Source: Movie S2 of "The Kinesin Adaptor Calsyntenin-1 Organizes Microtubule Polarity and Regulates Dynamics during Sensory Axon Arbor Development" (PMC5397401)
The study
The authors film growing microtubule ends in developing sensory (Rohon-Beard) neurons of living, anaesthetised zebrafish embryos, 18 to 26 h post fertilization, and test the role of the kinesin adaptor Calsyntenin-1 (Clstn-1). Each of these neurons has central axons in the spinal cord and a branching peripheral axon that grows to the skin.

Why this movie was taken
It shows the peripheral axon arbor of one neuron in an embryo injected with a splice-blocking morpholino against Clstn-1; a separate movie shows wild type. Single greyscale panel. White is EB3-GFP, which binds the plus ends of actively polymerizing microtubules, seen as moving spots ("comets"). Swept-field confocal stacks of 20 optical sections, 1 µm apart, were taken every 2.3 s; one second of playback is one minute of real time. The opening carries text and arrows added by the authors; a label marks the cell body as lying toward the top. Scale bar 10 µm.

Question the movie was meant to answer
Where do comets arise in this arbor, and in which directions do they travel relative to the cell body?

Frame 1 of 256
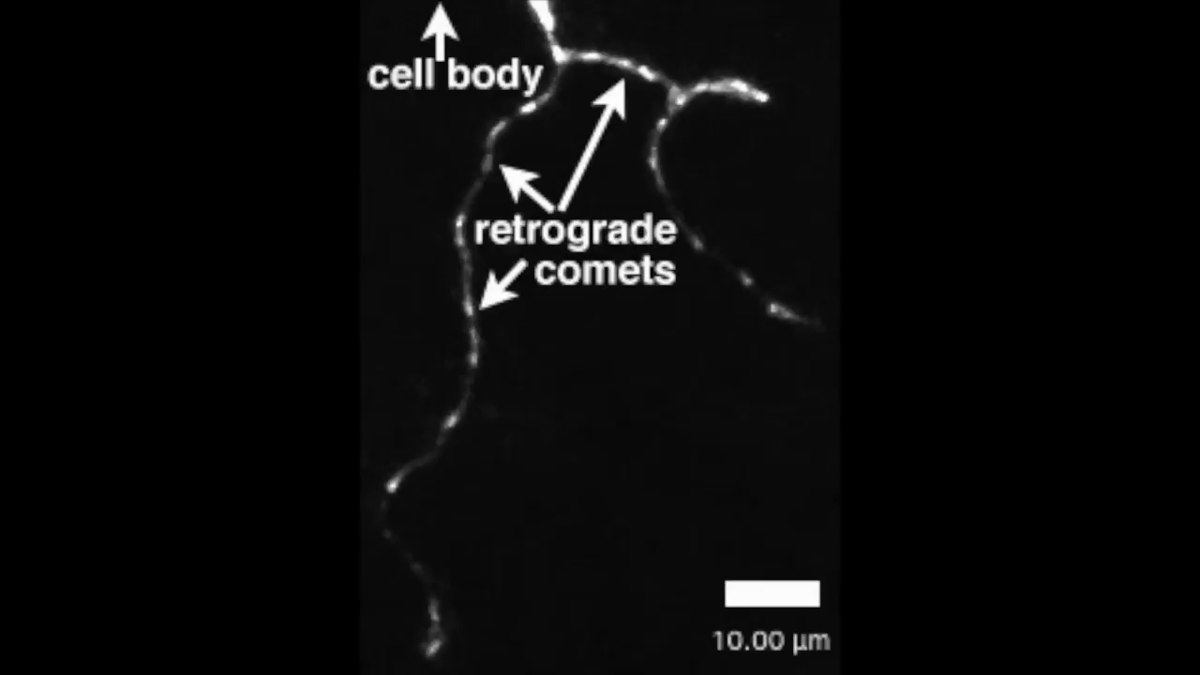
This Rohon-Beard neuron has built a branching peripheral axon that will supply the skin with touch endings, and microtubules are growing throughout the arbor. The trunk from the cell body divides into a long, thin daughter and a second branch, which soon forks again into a short, thick process and a slender one. EB3-GFP recognizes the cap of freshly added tubulin at growing plus ends, so each bright, elongated spot probably marks a polymerizing end; soluble EB3-GFP gives the fainter fill between them.

In axons generally, including these sensory axons in other work (PMC9596160), most microtubules point their plus ends away from the cell body, so comets run mainly anterograde. This polarity gives kinesins and dynein their outward and inward tracks. Clstn-1, knocked down here, is an adaptor linking cargo to kinesin-1, and the experiment asks whether its loss alters where microtubules start growing and which way they point.

Spots already occupy the trunk, both forks and the distal branches, and signal is densest proximally, where the thicker axon probably holds more microtubules. The authors' arrows mark where retrograde comets originate, two sites in the long daughter and one in the second branch, implying that some plus ends face the cell body. The spot now beside an arrow need not be such a comet, because a single frame shows neither direction nor origin.

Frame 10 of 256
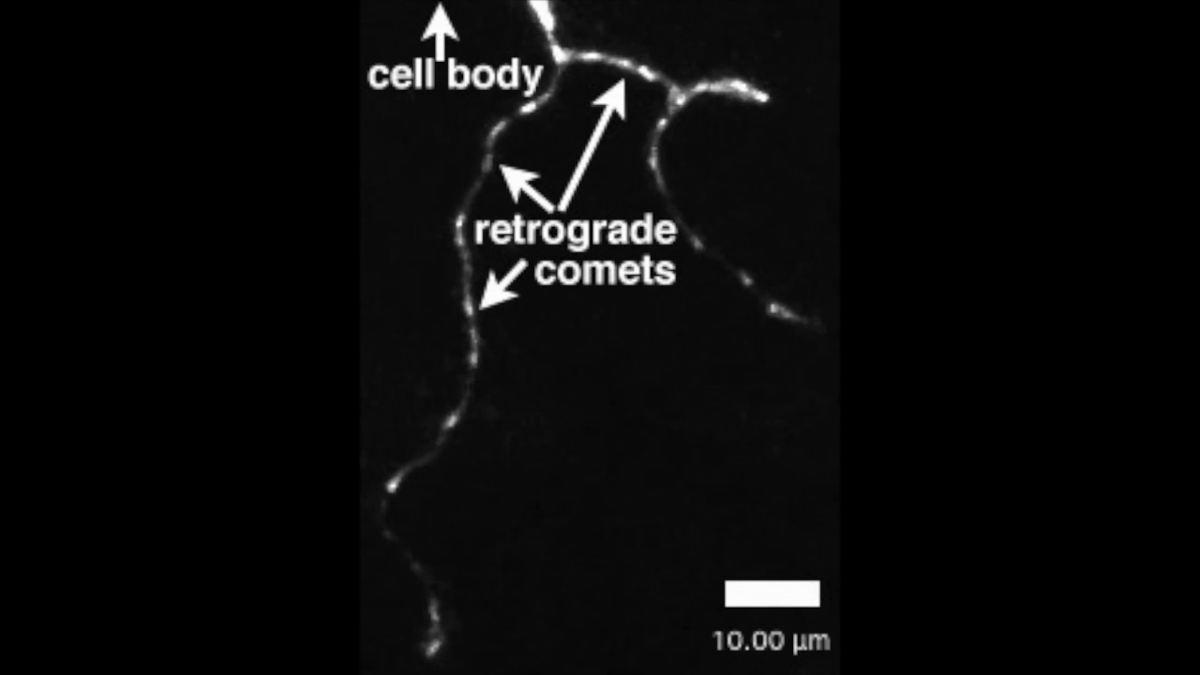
The arbor shows no change: every EB3-GFP spot in the trunk, both forks and the distal branches keeps its place and brightness, including those beside the three arrows. This is most likely one time point held on screen so the labels can be read, rather than a pause in microtubule growth. In neurons generally, plus ends advance at roughly 0.1 to 0.2 µm per second, and EB3 stays on a given stretch of lattice for only seconds before the GTP cap there matures. If these frames were successive stacks, about 20 s would have passed, and growing ends should have moved a few micrometres while others appeared or vanished. A simultaneous stall of every end is implausible, since ends that stop growing lose their EB3.

The interval therefore says nothing about comet direction or origin, and for now the retrograde origins rest on the authors' labels alone.

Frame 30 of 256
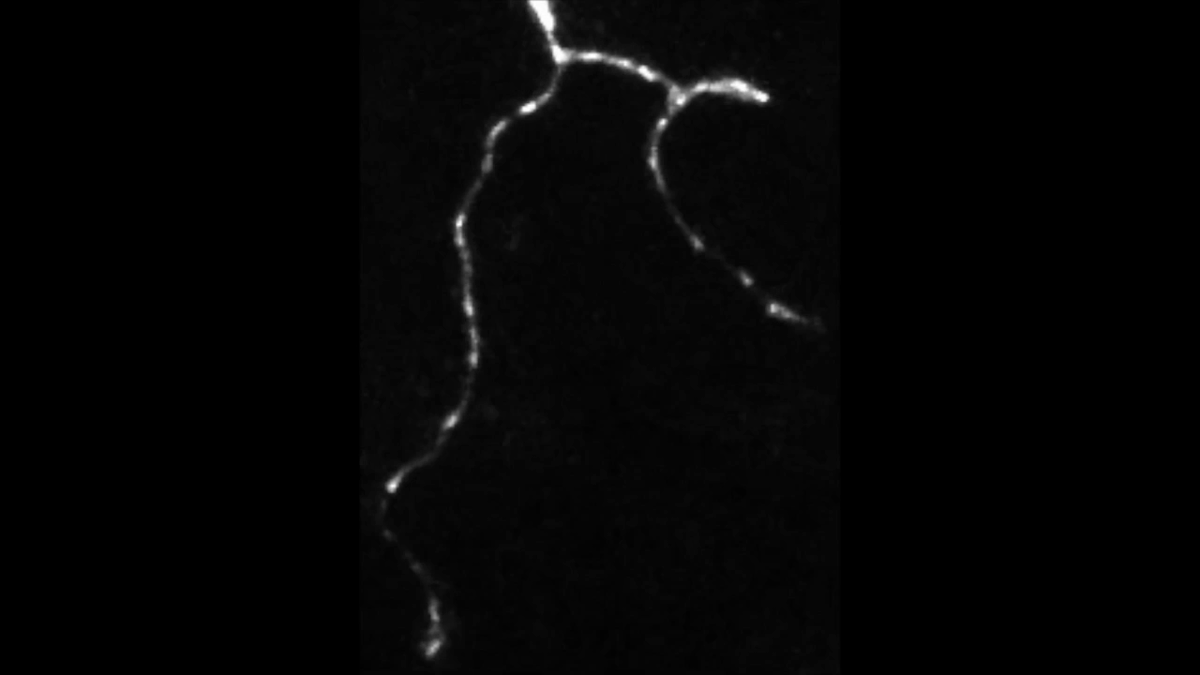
The microtubule ends have still not advanced: with the labels gone, every EB3-GFP spot sits where it did before, from the trunk through both forks to the distal tips. This strengthens the view that a single time point is being held, because growing ends would not all keep the same place and brightness over successive stacks. No microtubule growth can be read from this interval.

The arbor does give a clean baseline. No other labelled branch lay hidden beneath the text, so comets appearing later can be assigned to these processes. Some of the bright spots, especially at the forks and in the short, thick process, may be overlapping comets or soluble EB3-GFP filling a wider stretch of axon. Only true plus ends should travel steadily along the axon, so movement will separate them.

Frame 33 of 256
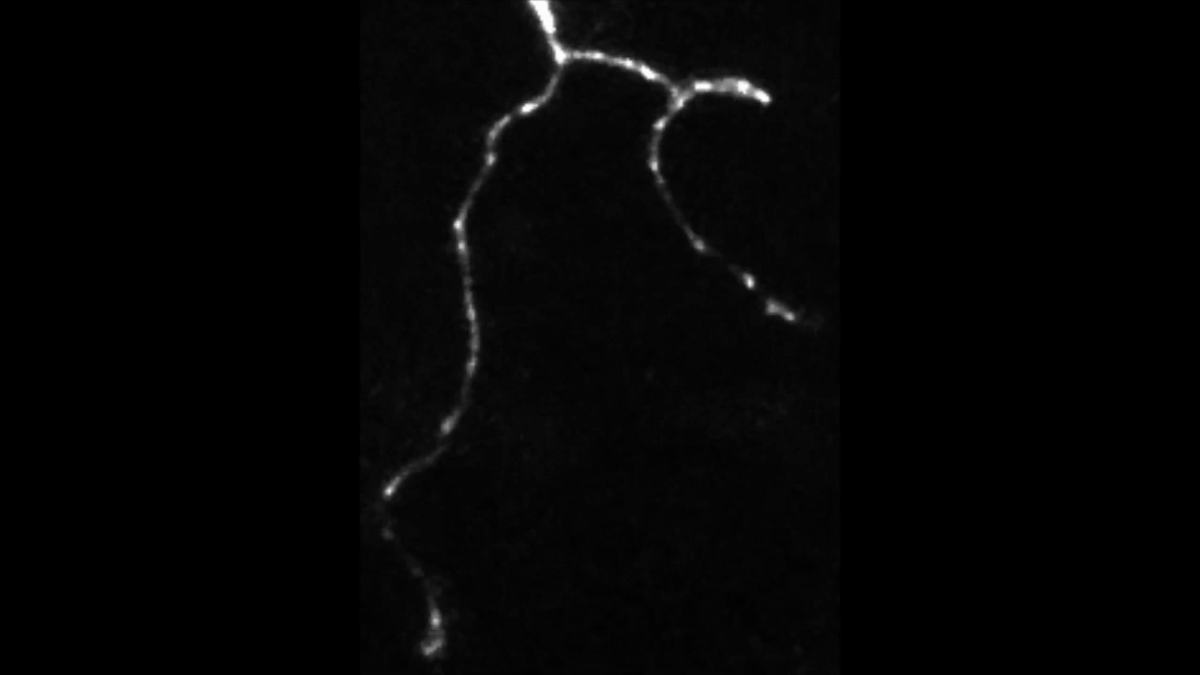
Microtubules are now visibly growing, because the held time point has ended and the last two frames are new stacks, covering about 5 s. Several EB3-GFP comets have stepped away from the cell body: in the long daughter, those in its distal half and near its tip each advance a little, and in the slender branch the outer spots edge toward the tip. The branch points stay put, so this is movement along the axon rather than drift of the embryo. Short, separate steps fit tubulin adding to individual plus ends that point outward, the usual axonal polarity.

At the base of the short, thick process, EB3 signal sharpens into a distinct spot. This could be an end starting to grow near the fork or a comet arriving from the parent branch, and two stacks cannot separate these. One spot in the proximal long daughter shifts slightly toward the cell body, but too little to call retrograde yet.

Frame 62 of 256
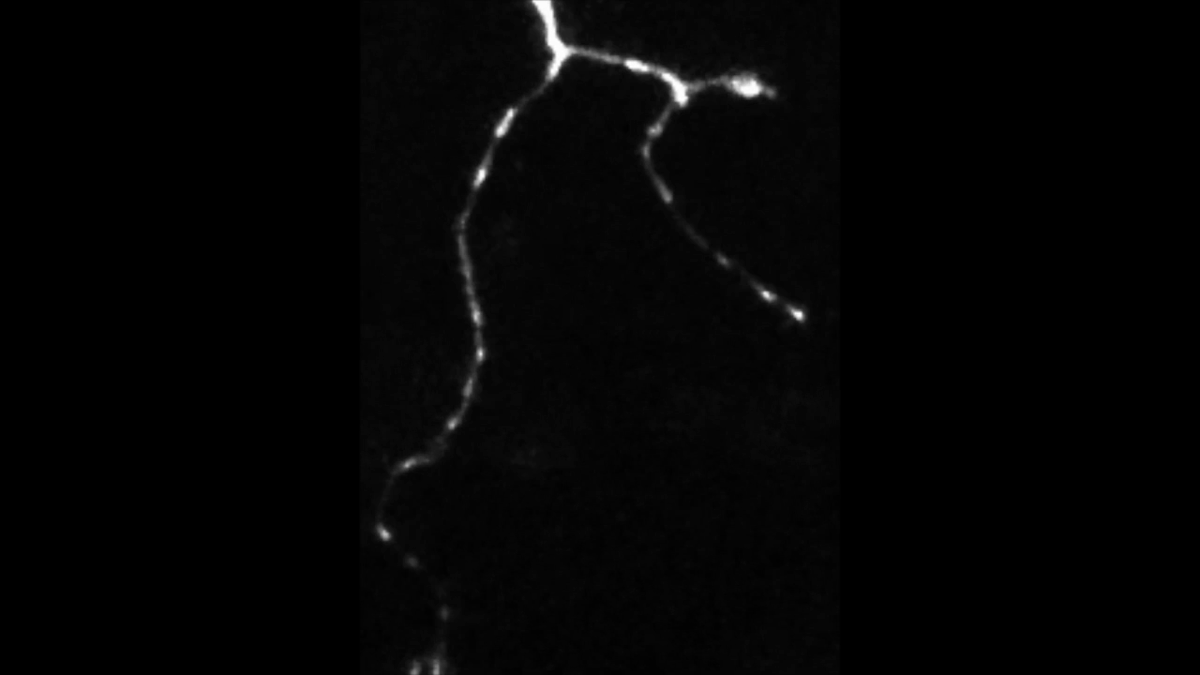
Microtubule growth is mostly outward over this interval of roughly a minute, but one end in the long daughter grows toward the cell body. At the proximal bend, the spot that had begun to shift inward keeps going for a few more stacks, covering about 2 µm in 12 s from the start of movement, until it meets a bright spot just ahead of it. The shaft between it and the fork keeps nearly the same length meanwhile, so straightening cannot explain the run. This is probably a short retrograde comet, from a microtubule with its plus end facing the cell body.

The other comets in the long daughter move steadily outward at about 0.1 µm per second, as do comets in the slender branch, fitting a mainly plus-end-out array. The two bright proximal comets each gain 3 to 4 µm outward, the inner one pausing for about 20 s on the way.

EB3-GFP builds up at the second fork, then extends into the base of the slender branch. Comets may be arriving from the parent axon or starting there; these frames cannot separate the two. In the short process, signal leaves the base and gathers near the tip, consistent with ends converging there. The long daughter's tip advances and splits into two prongs, suggesting an actively exploring growth cone.

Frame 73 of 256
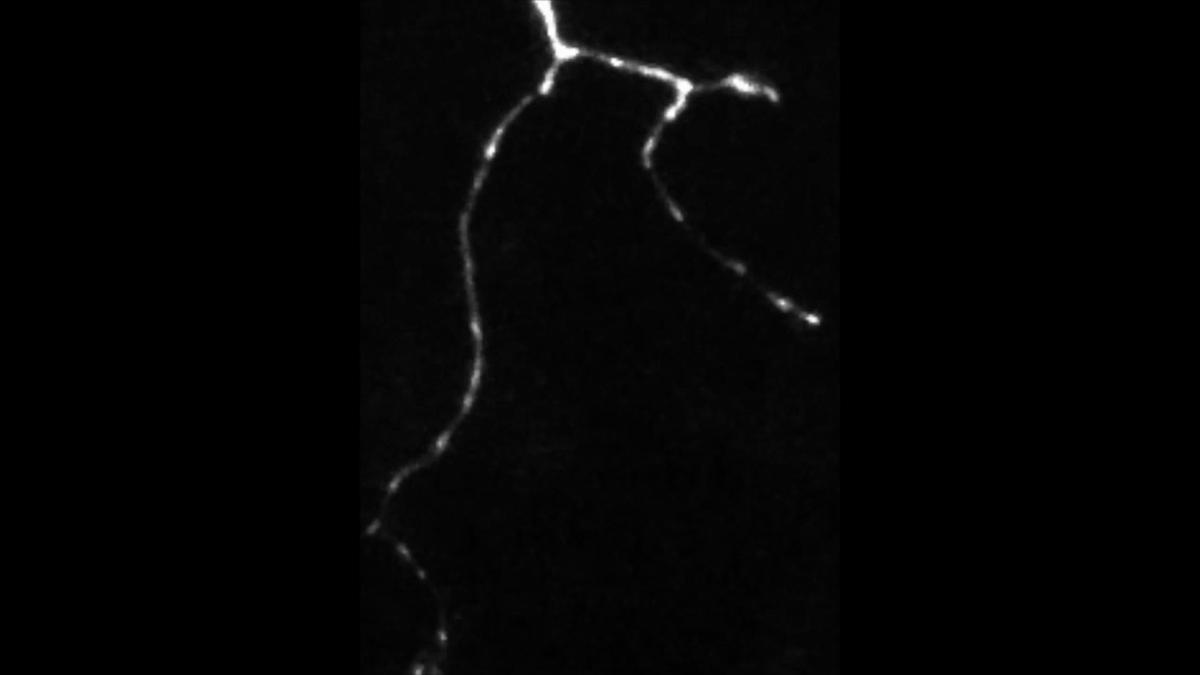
Microtubules keep growing outward along both main paths, while one end in the parent of the second fork now grows toward the cell body. There a comet separates from the crowded signal halfway along the branch and moves about 2 µm inward in roughly 15 s, against the outward traffic. Its steady run at about 0.1 µm per second fits a microtubule with its plus end facing the cell body, though crowding makes its exact starting point uncertain.

In the slender branch, the whole series of EB3-GFP comets advances over about 20 s, and the tip moves forward with the leading signal, so plus ends may be growing in step with tip extension. The second fork seems to feed this branch: EB3 massed there stretches into its base, though comet arrivals and new starts remain inseparable.

In the long daughter, the inner of the two bright proximal comets, which had paused, runs outward while its neighbour fades, probably reflecting renewed growth of one end and loss of the other's EB3 cap. Near the distal bend, a spot appears behind an outward-moving comet, then points off the main axon. It may be an end entering a small side protrusion, perhaps a nascent filopodium. In the short process, EB3 spreads to the tip.

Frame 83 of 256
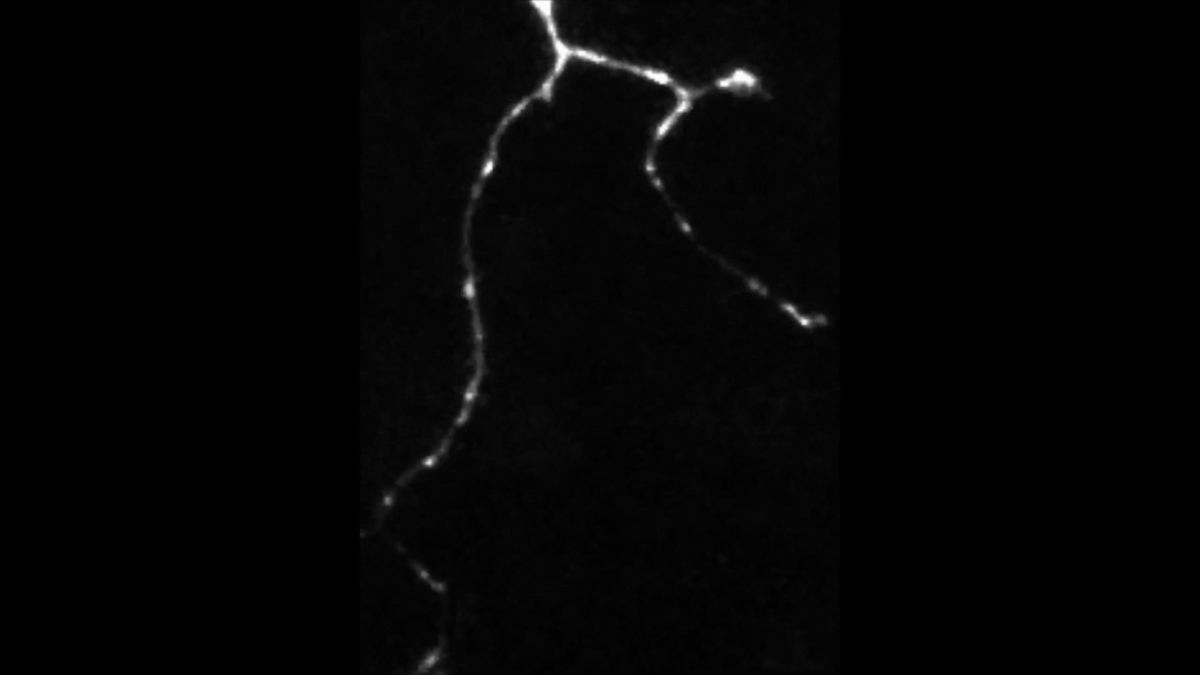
Microtubules keep growing outward in both long paths over about 20 s, but the parent of the second fork carries a retrograde comet. The end that had started inward there continues toward the first fork, gaining another 1 to 2 µm before it nears the signal crowded at that fork. Some microtubules in this branch therefore point their plus ends at the cell body.

In the slender branch, the leading EB3-GFP comet closes on the tip as the spot already there dims. The train behind follows, and signal at the bend separates into two spots. EB3 also moves from the second fork into this branch's base, so the fork still supplies growing ends, passing through or starting there.

In the long daughter, a spot emerges and brightens midway along the shaft with no visible comet arriving, close to where an arrow marked a retrograde origin. This suggests a local start, by nucleation or renewed growth of a paused microtubule, but it has barely moved, so its polarity is unresolved. Near the distal bend, the side spot moves outward off the shaft and fades, supporting an end entering a protrusion and losing its cap. Comets beyond continue outward.

In the short process, EB3 leaves the tip, which thins, and concentrates farther back, probably as ends lose their caps or the tip reorganizes.

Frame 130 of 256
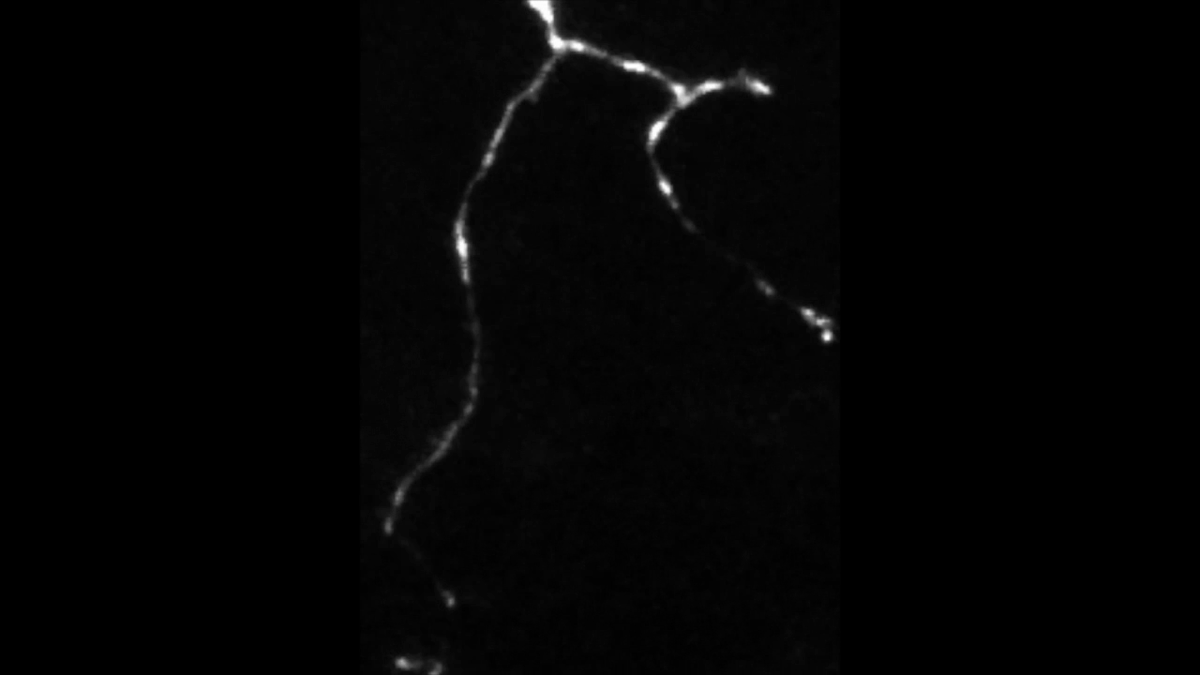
Retrograde growth is now unmistakable at two places in the arbor, although most ends still grow outward over this minute and a half. In the long daughter, the spot that had started midway along the shaft runs about 5 µm toward the cell body in roughly 45 s, at 0.1 µm per second, until it meets comets coming the other way. It began with no comet arriving from either side, so a microtubule with its plus end facing the cell body probably started or resumed growth locally.

The short process sends two comets back to the second fork, one after the other, each leaving the bulbous end and running 2 to 3.5 µm inward along the thin neck. Soon after the first reaches the fork, a strong, elongated EB3-GFP signal leaves into the slender branch, while the adjoining end of the parent branch is dim. That growing end started at the fork or turned the corner from the short process. Other spots in the parent branch probably move inward too, but cross outward ones.

The short process then becomes slim with EB3 along its length, and a comet runs outward to its tip, so its bulb reflects growth cone remodelling. In the long daughter, comets run outward from the proximal bend down the shaft and beyond the distal bend, where the side protrusion has vanished.

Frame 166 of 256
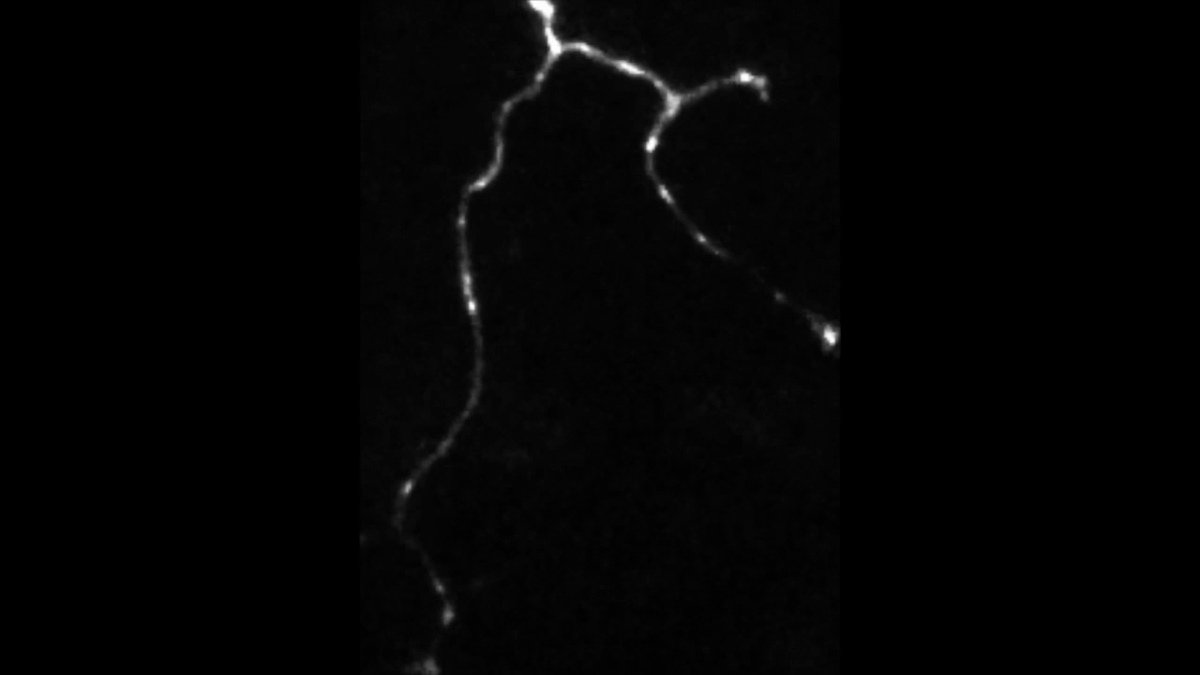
Microtubule growth is mostly outward over about 75 s, and one comet can now be followed through the second fork. It travels down the last part of the parent branch, brightens the fork and separates into the base of the slender branch, so at least some of this branch's growing ends arrive from the parent axon. It follows an earlier comet around the bend with steady spacing, consistent with individual ends growing at similar rates. Another comet reaches the slender tip, where EB3-GFP builds into a bright cluster, probably several converging ends. In the short process, a comet travels from near the fork to the tip, which then hooks sideways.

Nearer the cell body in the parent branch, a comet probably runs inward by 2 to 3 µm over about half a minute, while signal beside it moves outward. Overlap makes this less certain than an isolated run, but it fits a mixed array in this branch.

In the long daughter, comets advance through the proximal and middle shaft. Others pass the distal bend toward the terminal processes, evidence that the faint stretch beyond it still contains growing microtubules. A side protrusion appears at that bend, carrying little EB3, and fades, as expected of exploratory outgrowth not stabilized by microtubules. The proximal shaft becomes kinked, perhaps from reduced tension, so sideways spot displacement there is not microtubule growth.

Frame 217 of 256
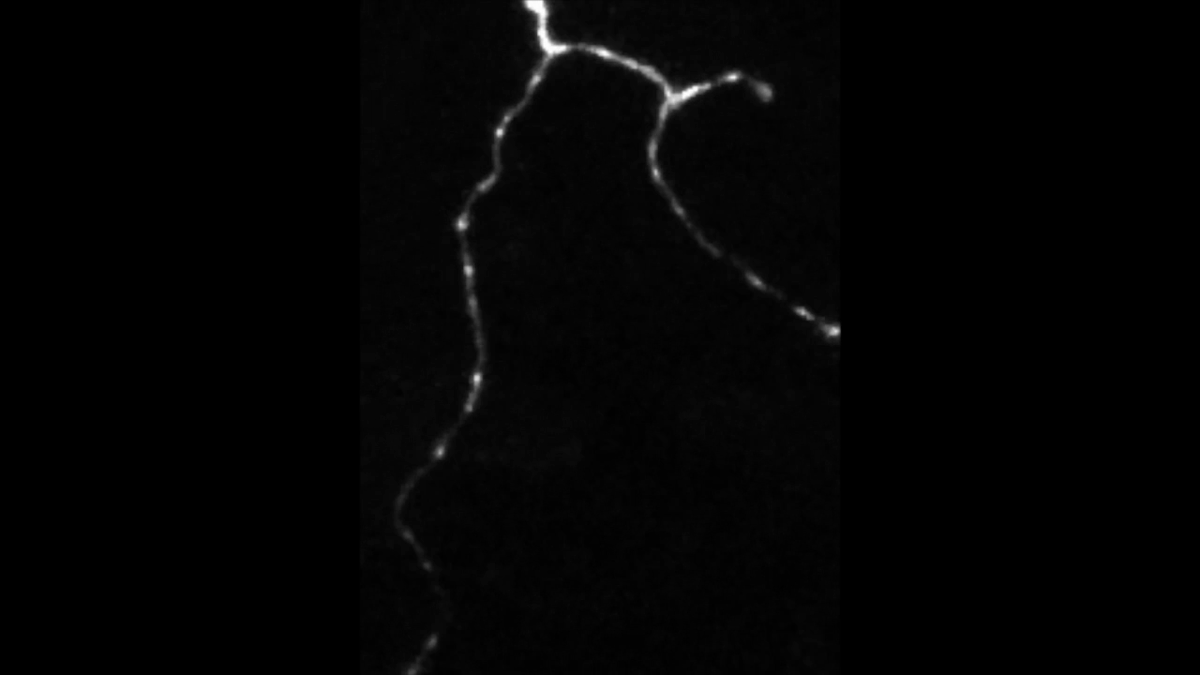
Microtubules keep growing mainly outward throughout the arbor for about 1.7 min, and the second fork again receives ends from its parent branch. A strong EB3-GFP signal in the parent branch shifts into this fork, builds there, then extends into the base of the short process. At least some of the fork's growing ends therefore probably arrive from the parent axon, although starts at the fork remain possible. A small spot in the base of the slender branch makes no outward run and merges with the fork signal. It could be a short retrograde comet, but the fork changes shape too much to be sure.

In the slender branch, a train of separate comets moves past the bend and joins others near the tip. In the long daughter, comets advance from the proximal shaft to beyond the distal bend, one of them nearly stalling below the kink before it moves on, so plus-end-out growth still dominates. Late in the interval, a faint spot at the proximal kink slips about 1 µm toward the cell body. It may be a slow retrograde comet, but it is dim and the kink is changing shape. The short process again ends in a small bulb, consistent with continued remodelling of its growth cone.

